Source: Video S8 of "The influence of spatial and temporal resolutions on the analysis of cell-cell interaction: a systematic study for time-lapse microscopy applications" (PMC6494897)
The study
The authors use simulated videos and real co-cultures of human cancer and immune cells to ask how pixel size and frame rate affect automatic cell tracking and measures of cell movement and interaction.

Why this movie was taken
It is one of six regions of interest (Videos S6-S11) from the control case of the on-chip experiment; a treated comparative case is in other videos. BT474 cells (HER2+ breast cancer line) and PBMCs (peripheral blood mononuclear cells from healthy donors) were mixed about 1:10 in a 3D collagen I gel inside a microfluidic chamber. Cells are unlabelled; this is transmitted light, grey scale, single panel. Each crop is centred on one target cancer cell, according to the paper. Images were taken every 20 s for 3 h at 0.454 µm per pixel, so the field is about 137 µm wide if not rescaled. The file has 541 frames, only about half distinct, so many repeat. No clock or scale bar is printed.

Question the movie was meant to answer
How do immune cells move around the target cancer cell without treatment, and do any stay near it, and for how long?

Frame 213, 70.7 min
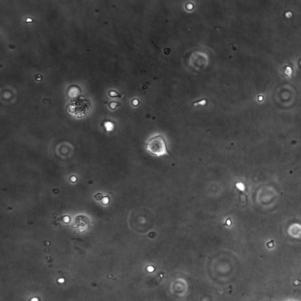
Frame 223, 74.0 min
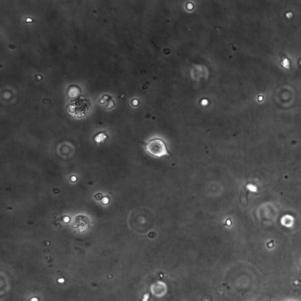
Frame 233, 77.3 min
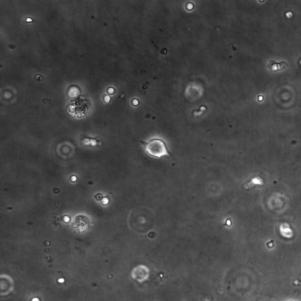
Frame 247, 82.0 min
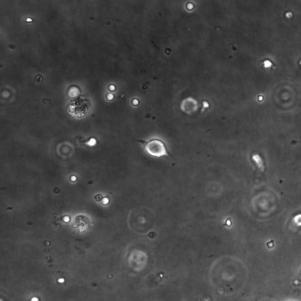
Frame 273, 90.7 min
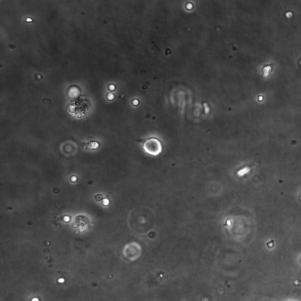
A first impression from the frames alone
Two motile immune cells become entwined, then round up together and stay put for over 100 minutes. Seen: both cells crawl during the first hour, overlap at about 66-74 min, and from about 76-77 min are two compact round bodies side by side until 180 min. The upper one opens a gap at about 123-128 min and is back by 133.7 min. Inference: near-simultaneous arrest after close contact is hard to explain by independent pausing. It suggests homotypic adhesion, a shared trap, or damage to both, and the return after the gap hints at a remaining tether. They then look like the never-moving round cells, which could be one route into that state.

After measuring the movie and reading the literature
Two immune cells touch, round up, park together
One pair of small crawling immune cells tangled and then both rounded up side by side for about 105 minutes, but the same two had rounded, rested and restarted earlier, and solitary cells in the same experiment also rest and restart, though for shorter times (up to about 71 minutes).

What decides the cause could not be tested: there is no viability dye, label or adhesion blockade, and only one pair in one field.

What is seen is real. Two small immune cells crawl over each other at about 65-74 min. The upper rounds at about 75 min, the lower at about 76 min, and both stay to the end, about 105 min. After small early shifts their centres sit 8.9 px apart. The upper moves off at 121.7-129 min and returns to the same spacing, while the lower cell and a neighbouring fixed body stay put, so this is not drift.

The first hour changes the meaning. After an earlier meeting at about 10-18 min, the two rounded up separately, 13 px apart, for 39 and 26 min, then restarted about 10 min apart. The round state was therefore reversible in these cells, which argues against damage. By eye they met three times; two meetings were followed by rest, and one by a joint touching stop. An automatic contact count failed.

The first reader's key argument, that independent pausing can hardly explain this, is not supported. Across four fields I count by eye about 21 rests of at least 20 min in which a cell rounds without a touching immune neighbour and later leaves; four exceed 50 min. Some are repeats by one cell. A shuffle of arrest times in S8 gave p = 0.24, a weak test.

Some results go the other way. None of those solitary rests reached 105 min; the longest was 71. Longer lone rests exist, but without a seen departure. The final onsets are within 1-2 min. Several restarts coincide with another cell arriving, and two cells elsewhere parked beside an already resting one. But no other pair of motile cells stopped together in the five other control movies, which cover three further fields because S6/S7 and S9/S11 overlap.

I favour ordinary stop-and-go with two cells stopping side by side (about 0.55), with contact-triggered arrest open (about 0.28) and a shared gel pocket possible (about 0.14). A tether is inference only; settling back into a pocket would look the same.

The source paper neither describes nor plots this. The nearest work is PMC6650390: NK cells in collagen alternate between rounded arrest and movement, averaging 106 min per mode. Only the pairing is left as new, and it is one case. A count of stops after contact against matched solitary stops in whole, non-overlapping fields would settle it.

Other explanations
1) Contact-induced arrest or homotypic adhesion: about 0.28. For: rest after 2 of 3 meetings; steady 8.9 px spacing, regained after the gap; two cells elsewhere parked beside a resting cell. Against: after the first meeting they parked 13 px apart and restarted 10 min apart; one meeting gave no rest; no second joint stop of motile cells in 3 further fields; about 21 solitary rests need no visible contact. Cells above or below focus could hide contacts.
2) Shared local trap (gel pocket): about 0.14. For: all rests are in one small area; return after the gap could be settling back into the same pocket. Against: resting places differ between the two occasions and both cells had left freely.
3) Damage or death: about 0.03. Against: earlier rest and restart; excursions at 122-129 and 171 min; brightness unchanged (217 to 219). For: they never leave before the film ends, and some never-moving bodies also give short centroid jumps (some sit beside cells or textured cancer cells), so the excursions alone do not prove life. Death during the final rest is not excluded.
4) Artefact (drift, repeated frames, debris already there): excluded.

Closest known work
Nearest: PMC6650390 (opened, passages): NK cells in collagen alternate between transient migration arrest and movement; arrested cells are rounder; 40% of time in arrest; mean 106 min per mode before switching. Same: rounding, reversible arrest, duration, collagen. Different: purified NK cells; no paired immune-immune stop in the passages read. What is left as new is only the pairing: two cells stopping within 1-2 min while touching, one case.
PMC3995717 (opened, passages): CLL lymphocytes cycle between round and irregular shape and make transient homotypic contacts in groups of 2-3. Different: leukaemic B cells in dense culture, contacts short.
PMC6143661 (opened, passages): activated mouse CD8 T cells form LFA-1/ICAM-1 clusters retained in tumours. Different: activated clusters, not a resting pair.
PMC5895587 (opened, abstract passage): B lymphocytes switch between individual and collective motility with density and matrix.
PMC2276041 (opened, passages): T cells in 3D collagen include a non-migrating population; homotypic aggregation via the uropod is cited for 2D substrata.
PMC9090490 (not opened, search opening only): run-and-stop T-cell migration in 3D.

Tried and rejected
Frame duplication (none). Drift as cause of the gap (no). Debris fixed at the two spots beforehand (no; cells seen arriving). Automatic search for joint arrests: hits in S9 and S10 were one cell counted twice or cancer-cell texture, so the S9/S10 pair statistics in a check are discarded; the S8 value (p = 0.24) rests on 11 detections, including a moving cell (f370-470) and repeat rests by one cell, and is weak. S8 f361-541 was dropped as a solitary rest: it wanders up to 10 px. Automatic counting of contact bouts failed. The solitary count is by eye and uncertain by a few.

